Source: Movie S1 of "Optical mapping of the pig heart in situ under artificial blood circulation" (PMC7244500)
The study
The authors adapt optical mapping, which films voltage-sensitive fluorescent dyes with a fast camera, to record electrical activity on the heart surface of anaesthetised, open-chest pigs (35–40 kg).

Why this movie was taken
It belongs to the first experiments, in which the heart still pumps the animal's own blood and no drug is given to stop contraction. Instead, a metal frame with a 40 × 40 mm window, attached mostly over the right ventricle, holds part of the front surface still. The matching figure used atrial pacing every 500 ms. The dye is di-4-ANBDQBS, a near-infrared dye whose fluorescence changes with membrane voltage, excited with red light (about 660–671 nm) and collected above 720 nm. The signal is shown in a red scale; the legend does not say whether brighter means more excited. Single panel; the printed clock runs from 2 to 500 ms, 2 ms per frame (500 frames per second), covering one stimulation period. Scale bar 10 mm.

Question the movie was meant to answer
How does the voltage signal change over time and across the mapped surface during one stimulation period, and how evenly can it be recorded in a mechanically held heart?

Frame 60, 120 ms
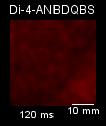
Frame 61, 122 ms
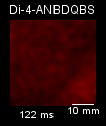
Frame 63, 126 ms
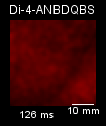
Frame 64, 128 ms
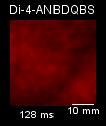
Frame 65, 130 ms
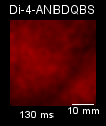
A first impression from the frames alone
Muscle on the two sides of the groove fires as two stepped territories about 9 ms apart, with the smaller side first. Seen: the patch passes half of its rise at about 119 ms and the broad area's centre at about 128 ms. The strip between them rises only weakly, with intermediate timing. The upper middle follows at about 130 ms, giving an apparent sweep several times faster than the pig epicardial conduction cited in the notes. Known: Purkinje fibres can excite separate parts of the wall almost together, and in many mammalian hearts the anterior right ventricle is among the earliest epicardial breakthroughs. Inference: if the strip is the interventricular groove and the broad area is right ventricle, the left side leads here. That could mean a relative right bundle branch delay, for example from mechanical pressure of the frame on the right ventricular wall, or simply a breakthrough lying outside the window. The movie does not establish which ventricle lies on which side.

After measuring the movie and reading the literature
Lower-right heart patch excites before right ventricle
In one beat of one atrially paced pig heart, a small patch across the coronary groove, probably left ventricle, excited about 8 ms before the right ventricle as a whole; the order matches that published for sheep hearts, and the change is a slope rather than a sharp step.

When a heart is paced from the atrium, the fast conduction system excites both ventricles from inside, so separate parts of the outer surface can light up almost together. The first reader saw a small patch rise before the broad area across an oblique strip and suggested two stepped territories, perhaps with a right bundle delay.

The order is real in this one beat: 793 of 793 broad-area bins activate later than every one of 118 patch bins, with medians 7.9 ms apart. Patch and centre differ by 9-10 ms at 10, 50 and 80% of the rise. Nothing else can confirm it: none of the three other movies opened has atrial pacing with the frame.

The step is not as described. Timing slopes by about 5.5 ms over some 12 mm up to and across the strip, then by another 4 ms inside the broad area, before becoming earlier again at the left edge. The strip's upstroke is slow there, and along a groove in Movies S2 and S3, where the paper blames large vessels. I tested whether the strip is a mixture of its two sides; it won in only 9 of 16 bins, and double slope peaks also occur in the patch (10 of 19), so mixing is possible but unproven.

Figure 2 labels the broad area right ventricle. Figure 6a, from a framed window, places left ventricle at lower right and the artery along the strip. The patch is therefore probably, but not certainly, left ventricle.

Speeds of 6.7-7.7 m/s in the broad area, against the paper's 1.21 m/s, suggest the surface is reached from beneath. Across the strip, 1.9-2.2 m/s is closer to ordinary conduction, so one wave crossing there remains a serious rival. In atrially paced sheep the left wall, right wall and outflow tract activate at 12.3, 16.3 and 25.6 ms: the same order, though with half the gap. In pigs, baseline activation is described as relatively uniform with the base usually last. Normal activation is the best account; bundle delay or frame pressure is neither needed nor excluded.

Figure 2a hints at the order without comment, but its lower-right edge is late and its 140 ms band is not what the movie shows. Figure S5a, a duration map of this experiment, could not be opened. This is a modest, probably ordinary activation sequence from one beat of processed display data, with its cause untested.

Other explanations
1. One wave crossing the groove from the patch, then joined by another from the left edge: about 20%. For: smooth timing over the strip; 1.9-2.2 m/s is less than twice the paper's RV average; maximum-slope times at the strip give about 1.1 m/s. Against: 6.7-7.7 m/s beyond it, and an earlier far left edge (125.9 ms) than centre (128.1 ms), so it cannot account for the whole map alone.

2. Right bundle delay or frame pressure: about 5%. For: the frame sat mostly on the RV and the LV side leads. Against: frameless sheep show the same order; the broad area activates nearly together (5th-95th percentile 125.5-129.5 ms), where slow spread would be expected (inference). Untested: no ECG, no recording without the frame.

3. Motion or display artefact causing the lag: about 5%. For: the paper reports contraction distortion at the edges; patch traces are distorted after about 150 ms. Against: parallel upstrokes, and a lag at all thresholds. Raw data would be needed to exclude it.

4. Depth averaging of a thicker LV wall: about 5% as main cause, possibly a contributor. In rabbit 90% of this dye's signal comes from up to 4.8 mm. The lag shrinks from 10.3 to 8.9 ms between 10% and 80% of rise, so only about 1.4 ms varies with level.

5. For the strip only: slow local conduction versus vessel or scatter distortion. S2 and S3 also broaden there (k about 4-5 against 2-4 beside it), and the paper blames large vessels. Optical mixing of the two sides is possible but not shown (9 of 16).

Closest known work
Nearest: PMC12259691 (opened), atrially paced sheep epicardium, 5 hearts: LV free wall 12.3, RV free wall 16.3, RVOT 25.6 ms. Same pacing chamber and same order; differs in species, isolated hearts, electrodes, no frame, smaller LV-RV gap. What is left as new: one pig beat, in situ, with a gap of about 8 ms next to the groove.
PMC7556294 (opened): anaesthetised pigs, baseline activation relatively uniform, latest usually basal; agrees with a late upper RV if upper is basal, but 'relatively uniform' gives no support to an LV lead.
PMC10488835 (opened): pig conduction speeds, LV 0.59 and RV 0.54 m/s; no sequence in the passages read.
PMC11122149 (opened): pig pacing and conduction speed; no sequence in the passages read.
PMC4400155 (opened): same dye in rabbit; atrial-pacing upstroke mainly transmural, deep signal.
PMC7698624 (opened): same group's review; frame limits and motion, no activation order in the passages read.

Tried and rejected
A 9 ms step at the groove: rejected; about 5.5 ms lies across roughly 12 mm, the rest within the broad area.
Optical mixing of two territories in the strip: not supported. Off-position templates were inconclusive, a first rerun crashed, local templates gave 11 of 16, corrected scale and margins 9 of 16.
Double-humped strip upstroke as a marker: rejected. Two slope peaks occur in 16 of 24 strip bins but also 10 of 19 patch bins and 5 of 30 near broad bins (0 of 42 far), so they follow weak or noisy signal as well.
My first distance scale was about 10% too small; corrected.
S2/S3 as timing controls: not usable; excitation enters from the lower left, and ventricular pacing is inferred from resemblance to Figure 3d. In both, groove times are later than either side (about 60-61 ms against 48-55), so an intermediate groove time is not a general rule.
Literature searches for a pig LV-versus-RV epicardial sequence with atrial pacing found none.

